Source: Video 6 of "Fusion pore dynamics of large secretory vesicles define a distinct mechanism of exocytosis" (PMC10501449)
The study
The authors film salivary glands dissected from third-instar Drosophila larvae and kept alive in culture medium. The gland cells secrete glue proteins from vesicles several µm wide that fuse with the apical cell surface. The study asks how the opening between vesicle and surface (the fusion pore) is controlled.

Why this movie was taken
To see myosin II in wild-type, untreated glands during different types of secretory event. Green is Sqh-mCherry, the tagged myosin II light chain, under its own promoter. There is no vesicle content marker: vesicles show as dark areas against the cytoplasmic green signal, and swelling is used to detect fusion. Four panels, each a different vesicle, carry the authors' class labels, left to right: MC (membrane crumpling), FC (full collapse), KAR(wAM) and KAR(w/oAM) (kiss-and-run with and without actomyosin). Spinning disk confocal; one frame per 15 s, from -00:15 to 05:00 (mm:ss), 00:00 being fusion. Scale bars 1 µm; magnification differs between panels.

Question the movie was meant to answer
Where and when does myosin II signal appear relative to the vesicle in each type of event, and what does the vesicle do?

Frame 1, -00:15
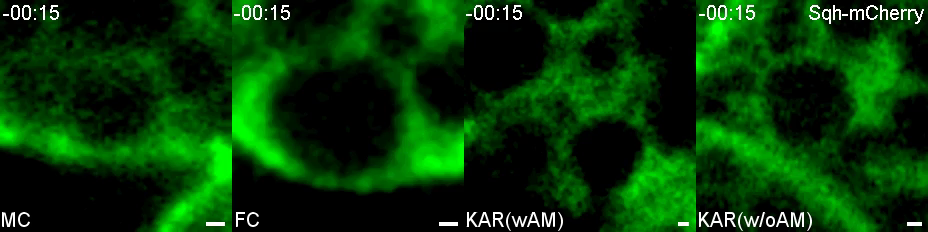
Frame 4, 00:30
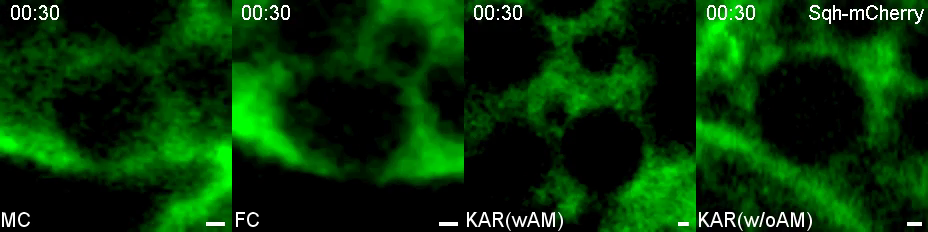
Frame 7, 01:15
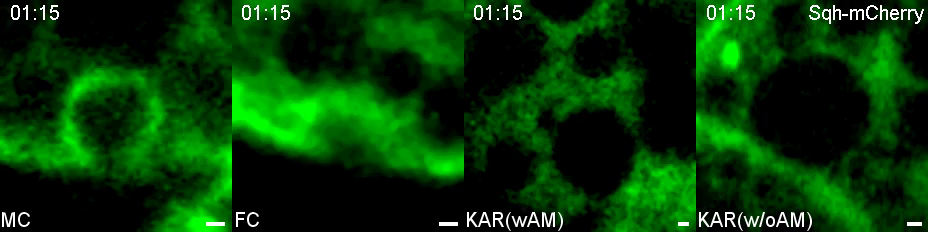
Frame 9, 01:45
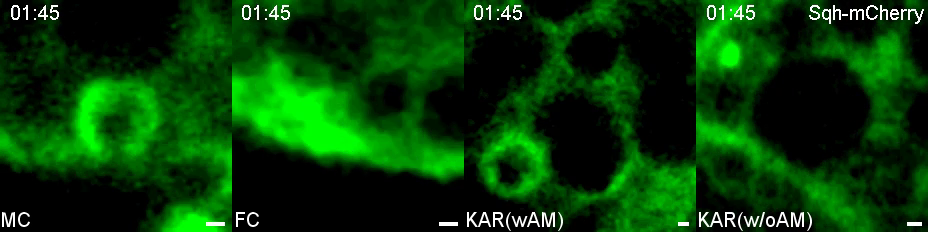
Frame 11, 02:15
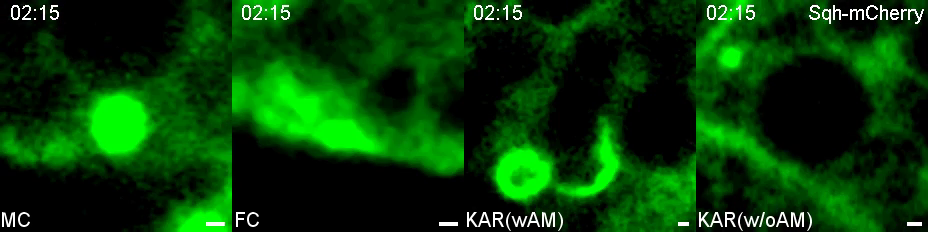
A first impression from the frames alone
The cup base forms near the vesicle's earlier tapered end, so this coat may be polarised opposite to the MC coat. Seen: up to about 00:45 the vesicle tapers to a point at one end. It is rounder by 01:00–01:15, and the cup later fills in around that same general end while the opposite side stays uncoated. The MC coat is strongest on the basal and lateral sides and weak toward the lumen. Inference: if the taper marks the neck or pore side, a kiss-and-run coat would contract from the pore end and push contents basally, while an MC coat contracts from the basal end and pushes contents out. Coat polarity relative to the pore could then determine the outcome. The lumen and pore are not identifiable in this panel.

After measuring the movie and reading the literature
Myosin cup squeezes a kiss-and-run vesicle inward
In this failed secretion event the contractile coat forms on the side that probably faces the cell surface and the vesicle is squeezed inward, but the paper's other measurable normal-gland example does not start its coat on that side, so coat position is not shown to decide the outcome.

Two tests bear against the idea, and others could not be run. The only other wild-type kiss-and-run movie with actomyosin (Video 3) does not start its coat on the surface side once pre-coat frames are subtracted: gain points left to basal, 197-253 degrees, and its gap does not match the bulge. A MIM-null example (Fig 6C) has its early coat on the inner side and still fails to release. Video 6 has no pore, lumen or content marker, and nothing here manipulates coat polarity.

Salivary-gland vesicles usually empty when actomyosin crumples them through an open pore. In kiss-and-run with actomyosin the coat contracts but the vesicle moves inward. In this one event the vesicle points downward through frames 1-8 (tip at 105 to 75 degrees), most strongly in frame 1, before fusion on the movie clock. Packing between neighbours explains that better than a neck; non-round vesicles before fusion also appear in Figs S5A and S3B. The myosin cup begins on the lower-right flank (44-46 degrees at 01:45), and its base reaches the former tip direction by 02:30 (83-91 degrees). The upper side gains nothing at first. The crumpling vesicle beside it gains myosin basally, with no early gain toward the lumen.

In Video 2 (CK666), where lumen glue identifies the apical side, actin appears there first (apical/basal gain 112/3, 205/32) and a glue bulge grows through the remaining gap (gap 210-250, bulge 215-262 degrees). By eye, Figs S2B, 7C and S3B agree and S5A is unclear. The total is 5 of 8 kiss-and-run events with actomyosin, this one included; 1 of 2 in wild type. Crumpling coats were basal-heavy in both Video 1 events and in a Video 3 vesicle that later crumples; a CK666 vesicle that later crumples was briefly apical-heavy, possibly through a coated neighbour.

The seen part is a cup on the probable surface side and inward movement in this event. Pore state, force direction and any causal role of polarity are untested. A closed pore could give both the coat pattern and the failure.

The paper reports the displacement, attributes it to contractility with a narrow or resealed pore, and draws the coated surface remnant. Fig 8 draws the crumpling coat with the pore side free. Tran 2015 already describes actin spreading directionally from the plasma membrane in productive secretion. What remains is a measured onset side in two events that did not repeat in a third; scoring coat angle against outcome in many wild-type events would decide it.

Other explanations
(1) Coat pattern is a consequence of the pore (about 0.5; compatible with the above). A wide pore leaves no membrane to coat on the lumen side; a sealed vesicle has it. For: V1 neck gap; CK666 keeps pores narrow and raises KAR. Against: does not explain a missing inner coat.
(2) Taper is packing, not a neck (about 0.7). For: strongest in frame 1; non-round vesicles before fusion in S5A and S3B. Against: it points to the probable apical side, and the figure's clock is 15 s later for apparently matching frames, so frame 1 may be at fusion.
(3) The uncoated part is, or merges with, another vesicle (about 0.2). For: the bulge reaches a small dark vesicle at 02:00-02:15; a reviewer read Fig 2A as two vesicles. Against: in V2 the bulge grows from a bud as the coated part shrinks.
(4) Section or tilt: inner coat out of plane (about 0.2). For: single plane and the lumen is not identified in Video 6. Against: V2 projection shows the same.
(5) Neighbour or adjacent-cell signal taken for the cup (below 0.05): gain is baseline-subtracted and time-locked.

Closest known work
PMC10501449 (source; opened): same event, inward displacement and two-lobed shape; does not measure or compare coat side between modes. PMC4686765 (Tran 2015; opened passages): in productive salivary-gland secretion, actin is recruited 'directionally' from the plasma membrane, myosin about 25 s after actin. A surface-first coat is therefore not specific to kiss-and-run, and this disagrees with a simple 'opposite to crumpling' rule; the passages read have no failed events. PMC6166140 (opened passages): actomyosin ring aids VWF release; distant. PMC4359923 and PMC10038153: abstracts only. Left as new: measured coat-onset side in this event and V2, with a failure to repeat in V3.

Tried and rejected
Raw V3 polarity was withdrawn: with pre-coat frames subtracted it reverses to left/basal. V3 bulge angles at frames 9-10 and 13 (273, 297, 304 deg) may include an upper-right neighbour. First segmentation merged neighbours. Radial outlines failed after coat onset, so fixed centres and masking were used, at two centres. Absolute myosin amounts were not used after saturation. CK666 late-crumple frames 9-10 are dominated by a coated neighbour at right. The taper as a demonstrated neck was rejected. Polarity deciding outcome was rejected as unshown. Literature searches for inward squeezing by a polarised coat found no direct match in this open collection.

